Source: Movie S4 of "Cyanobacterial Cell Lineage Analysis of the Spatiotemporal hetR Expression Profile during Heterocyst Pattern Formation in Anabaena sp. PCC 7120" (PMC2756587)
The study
The authors follow single filaments of the cyanobacterium Anabaena sp. PCC 7120 under the microscope after combined nitrogen is removed, a condition in which some vegetative cells become heterocysts (cells specialised for nitrogen fixation). They build cell lineages recording each division and differentiation.

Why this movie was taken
It is a reference recording made beneath a flat, nitrogen-free (BG-11 0) agar plate without microchambers, with less light exposure than their multi-filament recordings. Only bright field was recorded: there is one grey panel and no fluorescence marker, although the caption says "left". Whether this filament carries the PhetR::gfp reporter used elsewhere is not stated. 20x objective, 30 °C, under white light. The printed number is hours after nitrogen step-down, from 0 to 40, about one frame per hour. Scale bar 50 µm. Parts of other filaments are also in view.

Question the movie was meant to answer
How do individual cells along a filament grow, divide and change in shape after nitrogen step-down, and how are division and differentiation related?

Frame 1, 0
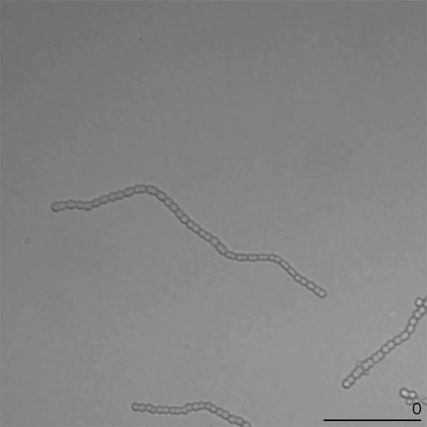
The organism is a filament of Anabaena, a chain of photosynthetic cells that stay joined after each division, so neighbouring cells are often sisters or cousins. In other work, these cells share a continuous outer membrane and exchange small molecules through septal junctions, which lets the chain behave as one multicellular individual. With combined nitrogen available, every cell can grow and divide. When it runs out, 2-oxoglutarate builds up and activates NtcA, which promotes expression of hetR, the master regulator of differentiation. Inhibitory peptides derived from PatS and HetN restrict HetR activity, so only spaced cells become heterocysts. These stop dividing, add thick envelopes that keep oxygen out, and export fixed nitrogen in return for carbon from vegetative neighbours. The movie asks how each cell's growth and division relate to that choice.

At step-down, the main filament appears wholly vegetative: several dozen cells form an unbroken chain roughly 160 µm long, with no distinctly enlarged, thick-walled cell. Shorter, rounded cells sit beside longer ones, some apparently pinched at the middle, so the cells are probably at different stages of their division cycles. Bright field cannot reveal hetR activity, so any early bias among these cells would be invisible here.

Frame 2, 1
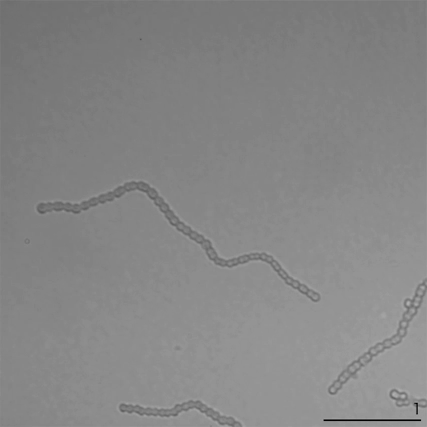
The filament keeps growing through its first hour without added nitrogen. Its ends have moved about 4 µm apart, a gain of roughly 3%, and the bend in its right half has deepened, so the true gain along the chain is probably somewhat larger. Cells elongating along the chain while the agar resists sliding could bow it outward in this way, although the agar settling could also contribute. The neighbouring filaments have shifted the same way by a similar amount, so the overall displacement is sample drift rather than gliding.

Continued growth this early suggests the cells still have usable nitrogen. In other work, starved filaments degrade phycobilisomes to recycle amino acids, and NtcA and hetR induction begins within hours. Neither would be readable here, as the darker cell interiors probably reflect a focus change. No new septum can be assigned with confidence, and no cell shows heterocyst shape, as expected for a process that usually takes about a day.

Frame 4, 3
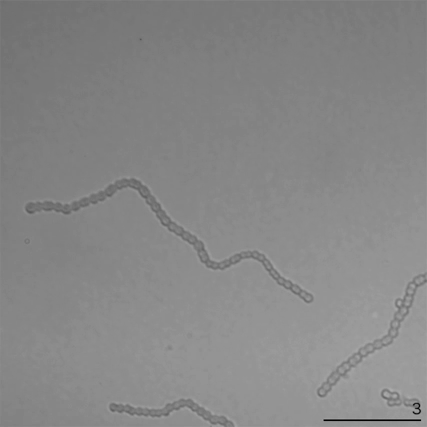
The vegetative cells are still elongating throughout the chain, so the filament grows from within rather than only at its tips. Its ends have moved only about 2–3 µm farther apart over two hours, but its path along the bends is roughly 4% longer, with gains in both halves and deeper bends. The neighbouring filament shows a similar small gain between its free end and its kink. This supports growth against resistance from the agar as the cause of the bowing, over simple settling. Turgor probably stretches each cell's side wall while new peptidoglycan is inserted, and attached neighbours push one another outward.

New wall and protein require nitrogen, so the cells are probably drawing on internal reserves and recycled protein. NtcA and HetR may already be rising, but nothing here can report them. No cell stands out in size or envelope, and no division can be assigned confidently: the shape of the chain still looks wholly vegetative.

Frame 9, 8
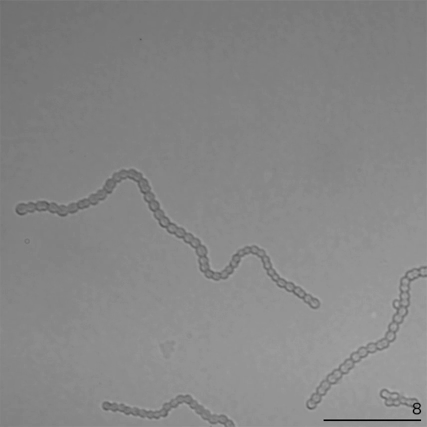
The vegetative cells have kept growing for eight hours without added nitrogen, with no sign of a halt. The main filament's path has lengthened by roughly 15% in five hours, a pace similar to or slightly faster than before, which would double it in about a day. Its ends are only about 8 µm farther apart, so much of the new length has gone into steeper bends. The neighbouring filament has also lengthened between its free end and its kink. Continued extension by both suggests that reserves and recycled protein, probably including phycobilisomes, still support wall and protein synthesis.

Constrictions between cells look sharper, and some longer cells may be dividing, but focus changes also alter these outlines, so I cannot assign a division securely. No cell has become distinctly large or thick-walled. In other work, hetR and patS expression is already becoming patterned by about this time, before visible differentiation; commitment could therefore be starting here among cells that still look vegetative.

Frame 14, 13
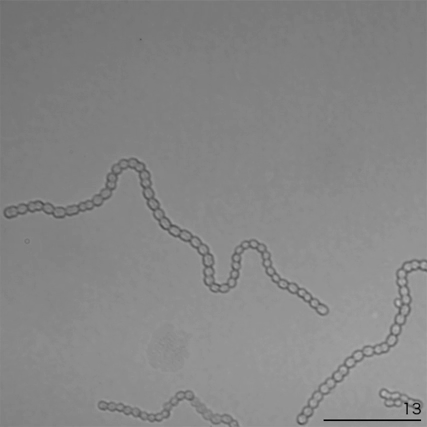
The vegetative cells are still growing at 13 hours, and some are probably now completing division. The main filament's path has lengthened by nearly a fifth in five hours, at least matching its earlier pace, while its ends are only about 11 µm farther apart; the rest of the growth has steepened the existing bends. On each flank of the upper arch, a long, faintly waisted cell has given way to two short cells with a clear constriction between them. The pairs are already distinct by hour 12 and persist through a focus change, so septation is the likeliest reading, although sharper outlines may make older septa easier to see.

These mother cells were still in the division cycle well after nitrogen step-down. That does not settle the fate of their daughters: either could still differentiate. In other work, commitment is placed at around 7–8 hours (PMC4382288), yet no cell here clearly shows that fate.

The expanding granular patch below the filament is probably a contaminating bacterial microcolony; any effect on the filament's nutrition is unknown.

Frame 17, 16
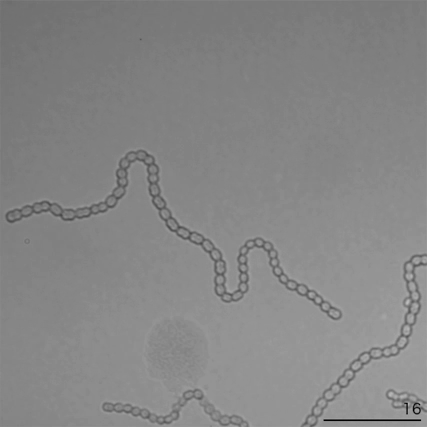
The vegetative cells keep elongating, at about or slightly above their earlier pace, with no sign yet that nitrogen shortage is limiting growth. The main filament's path is about 12% longer after three hours, or roughly 30 µm, while its ends have separated only about 5 µm, so the bends have steepened again.

Several cells are probably now preparing to divide. On the descending limb before the trough, one long cell has gained a faint waist at its middle, and a mark has appeared across another long cell further up the chain, as expected if FtsZ rings are directing septum growth. Neither has clearly become two cells. The paired cells on the arch flanks have rounded and separated further, which strengthens the earlier reading of division. Short and long cells lie in neighbouring stretches, so divisions remain unsynchronised along the chain.

No cell clearly shows proheterocyst form; any that are committed still look vegetative here. The presumed bacterial colony has about doubled in area and reached the lower filament.

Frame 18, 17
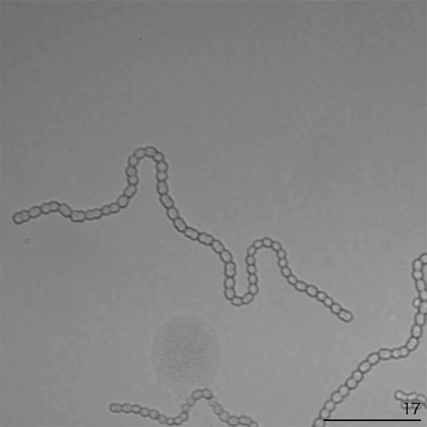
The vegetative cells keep elongating, with no clear change in pace: the filament's ends are about 2 µm farther apart after one hour, and both the upper arch and the trough have deepened slightly. The other filaments have shifted the same way, so the larger sideways displacement is again drift rather than gliding.

Division has not visibly finished in the candidate cells. The waisted cell on the limb above the trough still reads as one long cell, with side walls perhaps slightly more indented, and the marked cell farther up the chain also remains undivided. If both are septating, inward wall growth is taking more than an hour, which is plausible for cells whose generation time, judged from about 4% elongation per hour, is roughly 15–20 hours. Their neighbours between arch and trough have lengthened without an obvious new septum.

No cell has a recognisable proheterocyst shape, so growth alone does not reveal which cells are committed. The presumed bacterial colony continues to spread.

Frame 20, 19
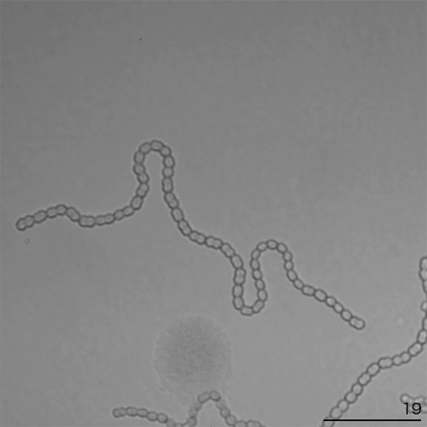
The vegetative cells keep elongating, and several are moving further into division, so about 19 hours without added nitrogen has still not stopped their cell cycle. The filament's path is roughly 10% longer after two hours, slightly above its earlier pace, and has now about doubled since step-down. Its ends are only about 4–5 µm farther apart; most of the new length has pushed the arch and trough into tighter, deeper loops.

The candidate on the limb above the trough now has two distinct lobes joined at a narrower waist, which strengthens the case for septation, although completion cannot be confirmed. Two adjacent long cells on the shoulder above it show similar midcell waists; if related, they may have inherited similar cycle timing. At the filament's arch-side end, the two-lobed terminal cell now looks more like two cells, probably sisters.

Cells septating this late have not left the cycle, but their daughters could still differentiate. No cell yet shows a heterocyst's enlarged, thick-walled form, so any commitment remains hidden. The presumed bacterial colony keeps expanding.

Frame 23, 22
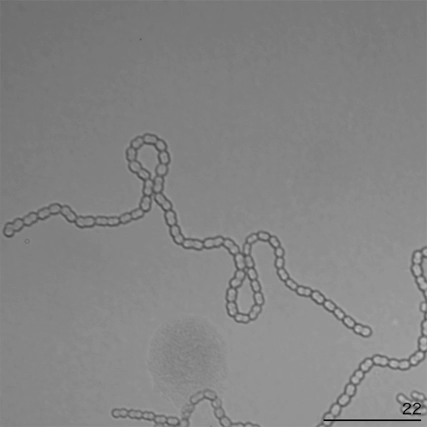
The vegetative cells are still elongating everywhere along the chain, and their growth has now folded the filament onto itself. Its path is about a fifth longer after three hours, clearly faster than before, yet its ends are only about 10 µm farther apart. The trough's limbs met first, about 20 hours after step-down, and the arch's limbs by 22. The right-hand filament is also bending more sharply, as expected for buckling under compression between growing cells. Cells touching side by side are unlikely to form septal junctions, so nutrient and inhibitor exchange probably still follows chain order.

Division is advancing slowly. The two-lobed cell above the trough now bends at its waist, as does one shoulder cell, suggesting nearly complete septa, although I cannot confirm separation. The trough-side terminal cell now looks like a pair of sisters.

On each flank of the arch, one cell now looks smoother, rounder and less waisted than its neighbours. Without a thick envelope or a clear size difference, this is only a hint of differentiation.

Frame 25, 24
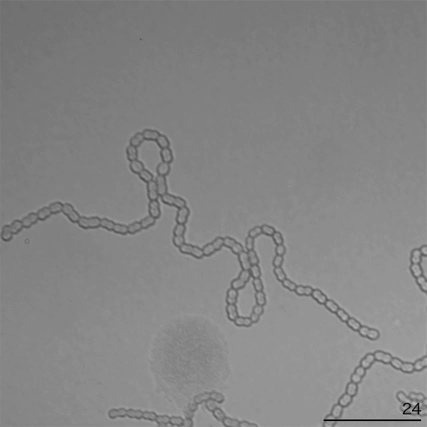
The vegetative cells are still elongating a day after step-down, and compression between them is now kinking the chain at its cell junctions. The ends are only about 3–5 µm farther apart, while the stretch between arch and trough has folded from a slope into a zigzag. In its corner, one bent cell now reads as two rounded cells, probably newly divided sisters.

The first heterocyst candidates are two smooth, rounded cells, one on each flank of the arch. Each is one member of a sister pair formed by hour 13, and in both pairs the other sister has lengthened. The candidate on the trough side stayed about the same size while the cell just below it lengthened visibly. Halted elongation without a waist, some eleven hours after birth, would fit a proheterocyst better than a newly divided vegetative cell, but no thickened envelope or polar granules can be made out.

Beside the presumed bacterial colony, the lower filament's arch gave way abruptly by hour 23, leaving one limb projecting past the other. Growth stress probably snapped a junction, though a tight fold remains possible.

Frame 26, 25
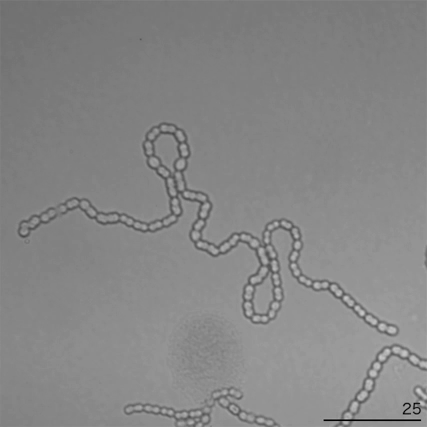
Differentiation is becoming visible: the two arch-flank candidates now look more like proheterocysts. Each remains a smooth, broad oval, while most cells nearby have two lobes. A focus change has made waists clearer throughout the chain, yet these cells show none, as expected if they have left the division cycle. Thickened envelopes and polar granules still cannot be made out.

A third smooth, rounded cell is emerging in the zigzag corner. It is one of the two new sisters there, and its more elongated partner already has a waist, so the two daughters of one recent division seem to be taking different paths. About five two-lobed units lie between the flank candidates and about four between the next pair, or roughly eight to ten future cells. That fits PatS-type inhibition, which this movie cannot test.

The filament's ends have barely separated, and its loops have enlarged only slightly. One cell in the free left arm has turned pale and narrow; it has probably been pushed out of the focal plane, though loss of turgor cannot be excluded from this frame alone.

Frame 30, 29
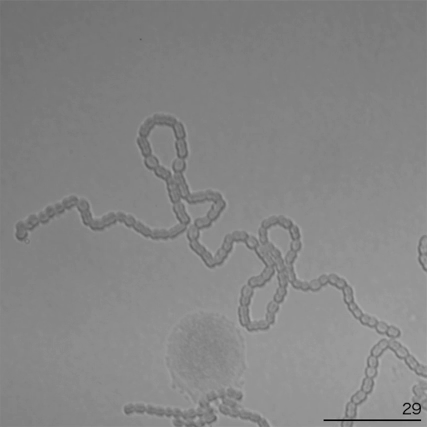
Differentiation is now clear in the shape of the chain. The two cells on the arch flanks and the one in the zigzag corner stay smooth, broad ovals without a waist through every focus change, while the vegetative units between them lengthen. Proheterocyst is now the best reading: these cells have probably left the division cycle and begun building envelope layers, though none can be resolved. Their interiors look paler than their neighbours', which would fit pigment loss and membrane reorganisation, but focus contributes.

Similar, less certain cells are emerging before the trough, on both its limbs, on the outer limb of the second arch and in both arms. Most of these were one lobe of a two-lobed cell around hour 25; that lobe has swollen while the other stayed slim, so one daughter seems to differentiate and its sister to remain vegetative. The uneven development suggests different commitment times or rates.

Vegetative growth continues: the ends separate only 1–3 µm, yet the loops enlarge, the zigzag sharpens, and the second arch's outer limb has reached the trough limb. Continued growth still cannot show whether nitrogen fixation has begun. The pale left-arm cell looks ordinary again, so it had not lysed.

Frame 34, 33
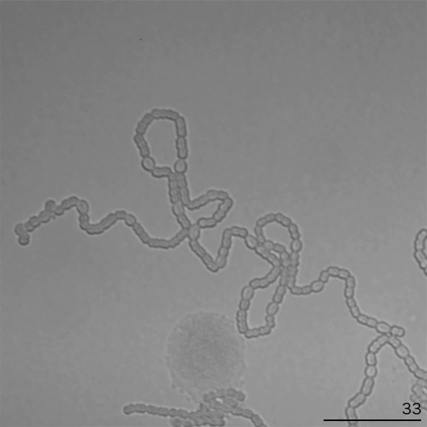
The filament is resolving into spaced proheterocysts separated by dividing vegetative cells. The arch-flank and zigzag-corner cells remain undivided, while the uncertain cells before the trough, on both its limbs, on the second arch and in both arms now hold the same smooth, broad, pale oval form. Others stand out on the first arch's outer limb and near the right tip. At the right tip the inner of the two terminal sisters has become the proheterocyst, while the end cell has grown a waist of its own. Since these features survive focus changes, pigment loss and wall remodelling probably contribute to the paleness, but envelopes and polar granules remain unresolved. The late appearance of some suggests staggered commitment; spacing is uneven, as inhibitor gradients in a growing chain could produce.

Vegetative cells between them still elongate and septate, widening both arches and deepening the trough, although the ends barely separate. Near the left end, one or two cells popped sideways by hour 32, probably compression-driven buckling at a junction. Whether the new proheterocysts already fix nitrogen remains unknown.

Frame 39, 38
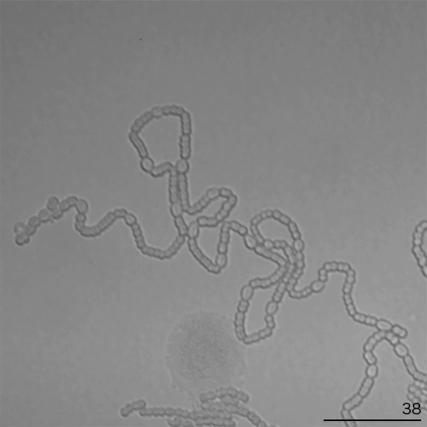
The filament is adding a second round of candidate heterocysts as vegetative growth stretches the gaps between the first ones. A smooth, broad, pale oval cell has emerged in three consecutive gaps: at the top of the first arch, in the zigzag loop and at the corner leading to the trough. A fourth, less certain, lies on the inner limb of the second arch. They become recognisable between about hours 34 and 36, each 47–50% of the way along its gap. These are also the longest gaps, about 65–90 µm between proheterocysts; the shorter ones, about 35–60 µm, have gained none. Mid-gap cells would be expected to escape PatS- and HetN-derived inhibition first as growth separates the existing sources, though the movie cannot show this. The earlier proheterocysts show no sign of dividing.

Vegetative cells between them still elongate and septate, but more slowly: the three consecutive gaps are roughly 13–20% longer after five hours, against 20–30% over the five hours before. Residual reserves or early fixation could support this.

At the buckled left end, one cell became a pale ring by hour 36 and stays so; lysis is possible, but it may have tilted out of focus.

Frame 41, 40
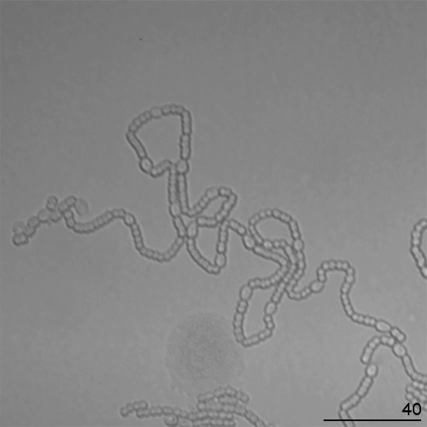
The growing chain is now breaking at its differentiated cells. Between hours 39 and 40, the left-arm proheterocyst nearest the buckled end became a pale, blurred outline that stayed in place, while the vegetative stretch it had joined slid about 6 µm toward that end. The cell has probably lysed or been torn free and tilted out of focus; which came first cannot be told. In the neighbouring filament at lower right, a vegetative cell also parted from a proheterocyst, which kept its shape, so separation there did not need lysis.

In other work, the septa beside a heterocyst are rebuilt to narrow the contact with its neighbours (PMC9503725). Such junctions would probably be weak under growth-driven bending, and breaking them would end exchange of fixed nitrogen and carbon across them.

Elsewhere the first arch widens slightly as vegetative growth continues, while the mid-gap candidates remain smooth and undivided, strengthening the second-round reading. Bright field still cannot show whether any cell fixes nitrogen.

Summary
Anabaena responds to nitrogen loss by dividing labour along a chain of attached cells. In other work, NtcA and HetR drive differentiation while PatS- and HetN-derived inhibitors space the heterocysts; bright field shows none of these molecules. Here, the vegetative cells never visibly stopped elongating. The filament doubled its path length by about hour 19 and reached about 2.6 times its starting length by hour 24, its relative growth speeding up on the way and slowing again after about hour 33. Because the ends separated little, growth between them folded the chain into loops, whose limbs touched by hours 20–22. Some cells had probably divided by hours 12–13, and others developed midcell waists over hours 16–22. Smooth, rounded candidates were hinted at by hour 22, clearer at about hour 24, and by hour 29 best read as proheterocysts, staying undivided while their neighbours elongated. More stood out by hour 33. Over hours 34–36, further candidates appeared in three consecutive gaps and, less certainly, in a fourth, as vegetative growth lengthened those gaps. By hour 40, connections were failing beside differentiated cells in two filaments.

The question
Largely, for shape and lineage; not for the moment of commitment. Vegetative cells elongate, develop a waist and become two shorter cells, out of step along the chain (hours 13, 16, 19 and 22). Proheterocysts become broad, pale ovals, and none was seen to divide once recognisable (hours 29, 33, 38 and 40). The two meet in the sister pairs. Each arch-flank proheterocyst was one daughter of a division seen by hours 12–13, about ten hours before it looked different; the zigzag-corner one came from a division at hours 22–24; and those on the trough's limbs, in the left arm and near the right tip emerged as one lobe of a two-lobed cell. In each of these the other sister stayed vegetative. So division is compatible with differentiation, and sisters can take different fates. Whether division is needed, or commitment precedes it, cannot be told: sister pairs are read from waists in hourly frames, focus changes blur septa, and commitment is invisible.

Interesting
First, late candidates arose only in the longest gaps, about 65–90 µm between proheterocysts, and 47–50% of the way along them; seven shorter gaps gained none. Gap growth may release mid-gap cells from inhibition. I am fairly confident of the positions, less of the cause and of the fourth candidate. Lineage tracking with a hetR reporter, in wild type and in patS or hetN mutants, would test this.

Second, sister cells repeatedly took different fates. Unequal inheritance, a small size difference at birth or lateral inhibition between sisters could each explain it. Confidence is good for the flank and corner pairs, moderate for the rest. A hetR reporter imaged through these divisions, with daughter sizes measured at septation, would separate these.

Third, connections failed beside differentiated cells at hours 39–40. Heterocyst junctions may be mechanically weak, making growth stress a source of fragmentation. Confidence is low: there are two events, and one cell may have lysed first. Compare breakage sites in straight channels and under imposed bending, with a viability dye.

Fourth, the filament more than doubled in length before any clear heterocyst appeared. Recycled protein may pay for this, but residual nitrogen or the presumed bacterial colony could contribute. I am confident of the growth, not its source. Axenic repeats, phycobilisome-degradation (nblA) mutants and cell-resolved tracking of pre-labelled nitrogen and ¹⁵N₂ would separate these.

